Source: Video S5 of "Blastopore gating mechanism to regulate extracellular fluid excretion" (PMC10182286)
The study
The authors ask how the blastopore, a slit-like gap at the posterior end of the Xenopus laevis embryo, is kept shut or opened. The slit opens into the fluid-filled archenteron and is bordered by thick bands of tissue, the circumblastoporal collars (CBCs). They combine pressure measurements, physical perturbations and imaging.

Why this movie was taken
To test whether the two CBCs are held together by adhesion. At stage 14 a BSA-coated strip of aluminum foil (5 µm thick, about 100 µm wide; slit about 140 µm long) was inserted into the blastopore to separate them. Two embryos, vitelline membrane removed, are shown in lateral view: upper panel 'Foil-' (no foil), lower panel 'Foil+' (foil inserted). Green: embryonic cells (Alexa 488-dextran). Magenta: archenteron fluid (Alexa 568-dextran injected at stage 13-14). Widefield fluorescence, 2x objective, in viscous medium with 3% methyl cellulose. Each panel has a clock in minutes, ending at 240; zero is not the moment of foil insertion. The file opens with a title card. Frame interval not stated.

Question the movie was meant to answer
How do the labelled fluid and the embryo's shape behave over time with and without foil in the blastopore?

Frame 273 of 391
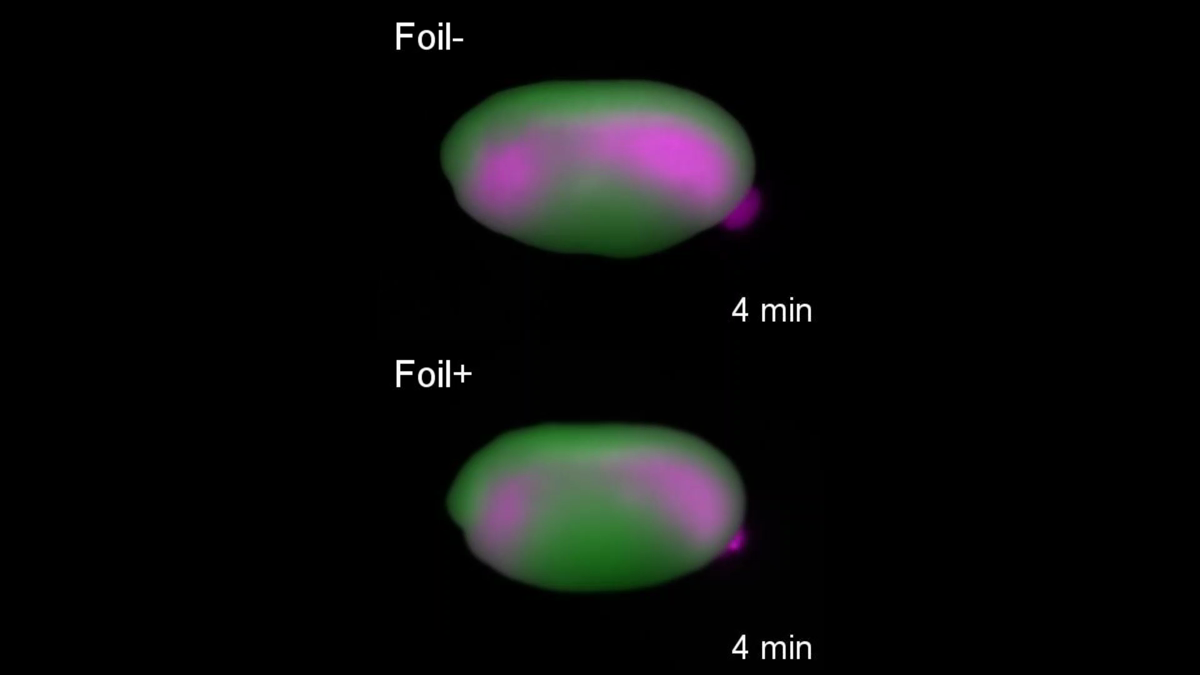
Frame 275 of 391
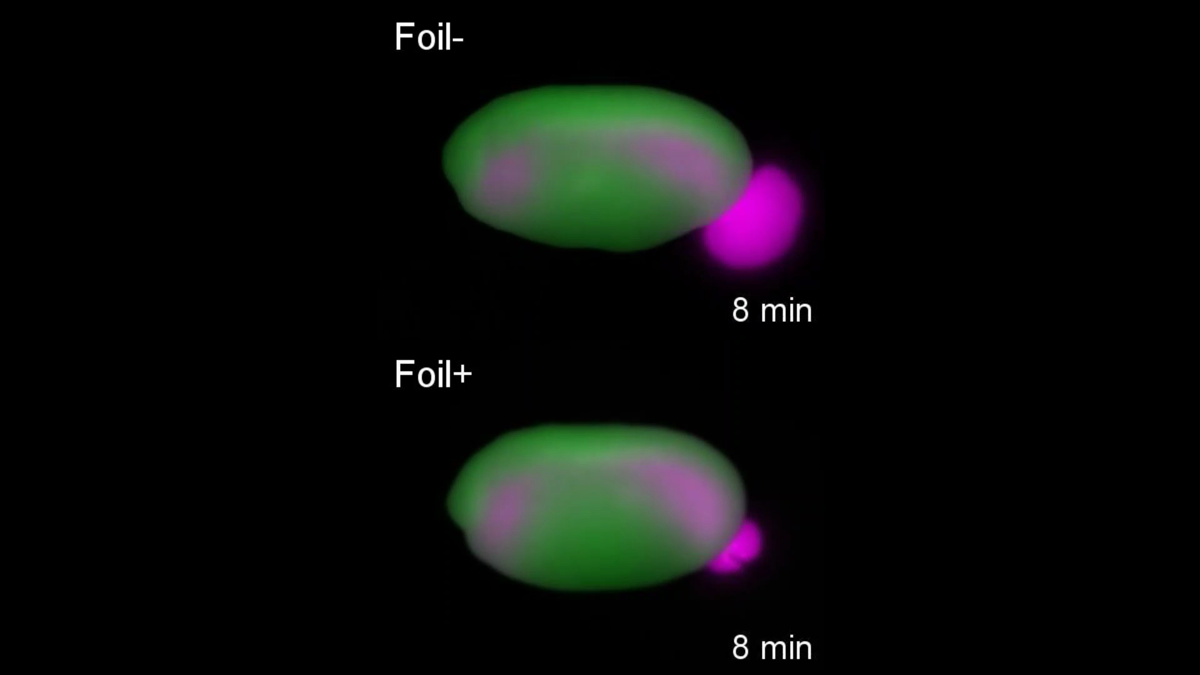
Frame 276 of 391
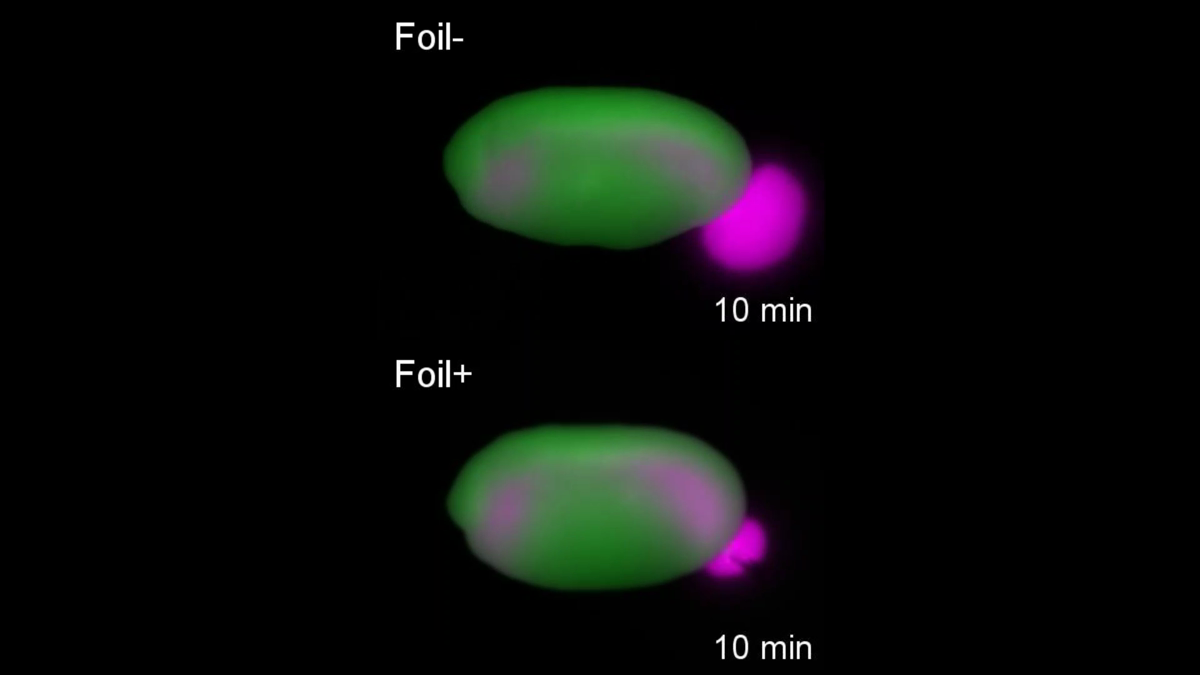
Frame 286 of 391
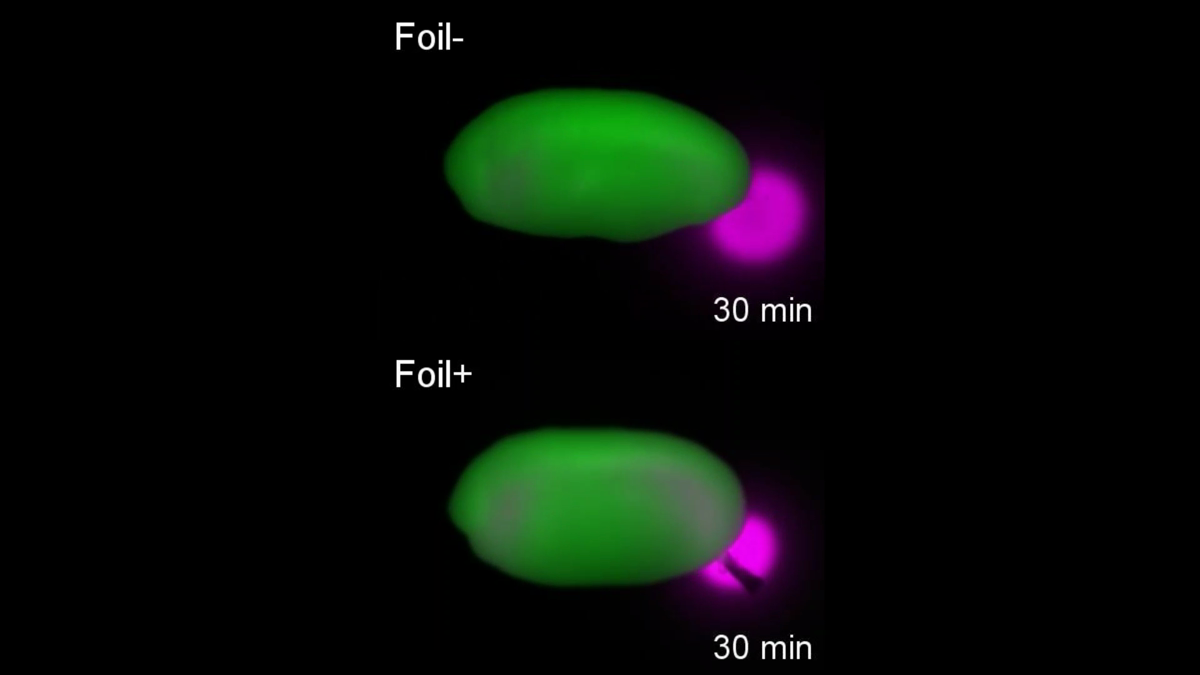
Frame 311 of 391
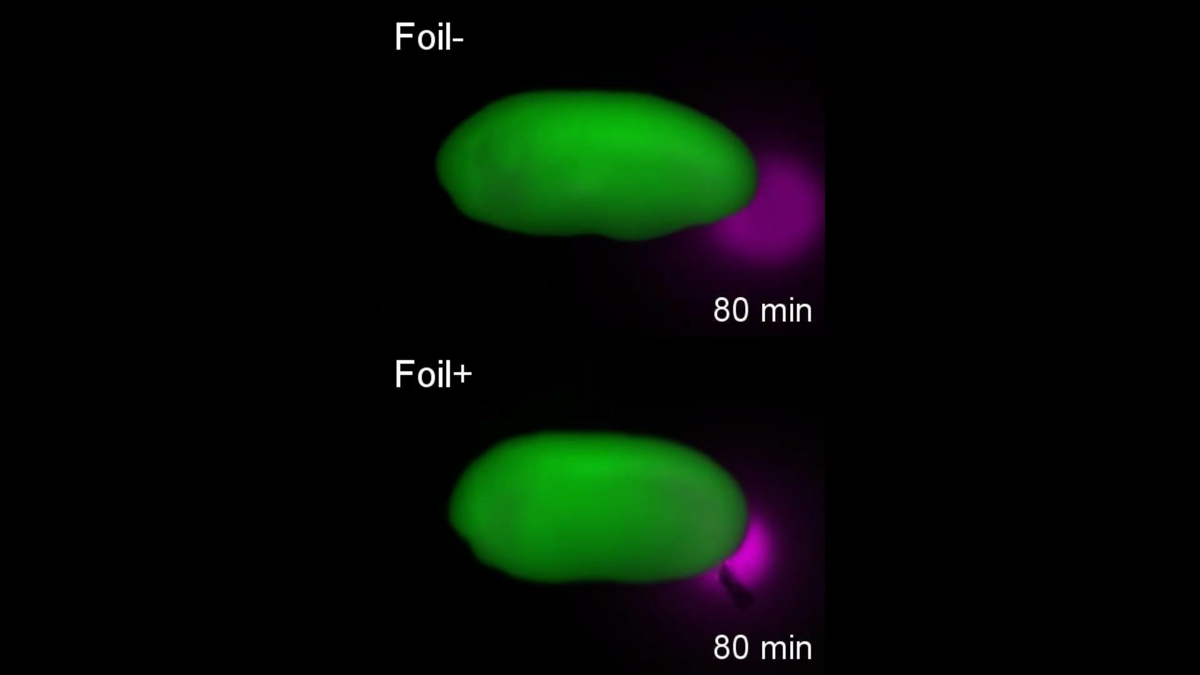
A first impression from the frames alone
Fluid lies along both edges of the foil while the facing side stays dark, suggesting outflow past the uncovered ends of the slit. The strip appears as a dark bar between a larger dorsal-posterior lobe and a smaller ventral lobe of tracer. If the slit lies in the midline and separates left and right collars, a lateral view should show the strip roughly face-on. Fluid on the near face would then hide the bar, yet it stays dark. Fluid may therefore escape mainly at the dorsal and ventral ends of the slit that the foil does not cover, or along the hidden far face. This matters because the uncovered ends are also where adhesion between collars remains possible. The dorsal lobe is larger and lasts longer, so the two exits may be unequal.

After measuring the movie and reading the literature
Foil strip hides fluid lying behind it
In the one frog embryo shown with a foil strip in its rear opening, the strip looks like a dark bar between two bright lobes because it hides fluid lying mostly behind it, and the picture cannot tell whether that fluid left by the ends of the opening or along one face of the foil.

What cannot be settled comes first. Where the fluid leaves the slit is not visible: there is one foil embryo, one side view and no posterior view. In simulation, one drop behind the foil and two end drops displaced behind it give equally dark bars. The first reader's exit route is therefore neither shown nor excluded.

The picture itself is real. From 8 min after excretion begins, expelled dye is divided by a dark bar into a larger dorsal-posterior lobe and a smaller ventral one. At 30 min the bar is about a quarter as bright as the lobes; the foil-free drop gives 0.95-0.99 in 9 of 9 profiles.

The reader was right that the foil is near face-on. The bar is about 85-115 um wide, matching the ~100 um strip and not its 5 um edge, and Fig. 3C-D shows the strip between left and right collars. The reader was largely right that little dye lies before the outer foil. Dye shared evenly between the faces, whether from one drop or two end drops, should leave the bar at 0.55-0.70 of lobe brightness; we see 0.23-0.27. The simplest account is occlusion: most dye lies behind the strip, and a drop several times wider than the strip shows past both edges. I give this 80%. Both lobe outlines fit one circle in 4 of 5 frames about as well as the control's does, but merged drops would too.

Several measurements speak against a simple version. Next to the embryo the bar is bright at 8-16 min (0.79 of lobe brightness at 10 min) and darkens to 0.37 by 46 min, so some dye may first have lain in front, or the foil was bent. Two early foci lie about a slit length apart, and at 10 min the fitted lobe centres are further apart than in the split control. These fit end exits, though an opaque bar across one drop also makes two foci.

The lobe imbalance is weak evidence. The area ratio stays near 2 until 30 min and reaches 7 by 80 min while the foil turns into the ventral lobe, and the dorsal lobe is at the display ceiling for part of that time.

That the foil rests on one wall of the opened slit, so that flow runs along one face, is inference (55%); Fig. S5H only shows the collars well apart at excretion. The paper prints the picture in Fig. 3J; the passages read do not discuss it. The uncovered slit ends, 100 versus 140 um, are a design limit visible in the paper's own numbers, independent of this movie.

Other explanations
(a) Exit past the two uncovered slit ends (first reader), with the dye then settling behind the foil. For: at 6-8 min two foci about 16-18 px (130-150 um) apart, near the 140 um slit length; 10 min centre separation above control; simulation fits. Against: an opaque bar across one drop gives two foci too; symmetric end drops centred on the foil plane are disfavoured (0.55-0.68). About 25%, not excluded.
(b) Foil edge-on with fluid on both broad faces. Against: bar width, Fig. 3C-D. About 3%.
(c) Fluid on both faces at first, the near share then lost. For: bright base at 8-16 min. Against: outer bar dark when first seen. About 15%; can coexist with occlusion.
(d) A stronger or longer-lasting dorsal exit. S1 without foil (1 embryo, posterior view): labelled area widest in the middle at 16 min (dorsal/middle/ventral 90/126/83 px, including stained rim tissue), late gap widest dorsally at 84-104 min. In the foil movie the foil's movement and display ceiling confound it. Cannot be judged here.

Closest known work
PMC10182286 (source; opened): same experiment and same picture in Fig. 3J, orientation in Fig. 3C-D; differs in that the route round the foil is not discussed. PMC5896886 (opened by keyword only; hits were in the reference list): blastopore closure forces in Xenopus, no fluid release or foil found. PMC7618325 (not opened, abstract only): lumen pressure in chick. Four searches found no study of fluid routes past an insert in the blastopore. What is left as new: only the optical reading of Fig. 3J, not a biological result.

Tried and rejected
Edge-on foil: rejected by width. Using bar darkness or outline fits to choose between one and two exits: rejected, since both models fit and the control outline splits similarly. First blur model was fitted at its grid limit and overstated glare (0.32-0.33 with no dye in front, observed below it); replaced by four blur settings, where only the contrast with 0.55-0.70 is used. Edge fits at the bar base failed in frames 276, 290, 304 and 311. First S1 slit threshold found nothing. Foil position before 6 min not traceable.

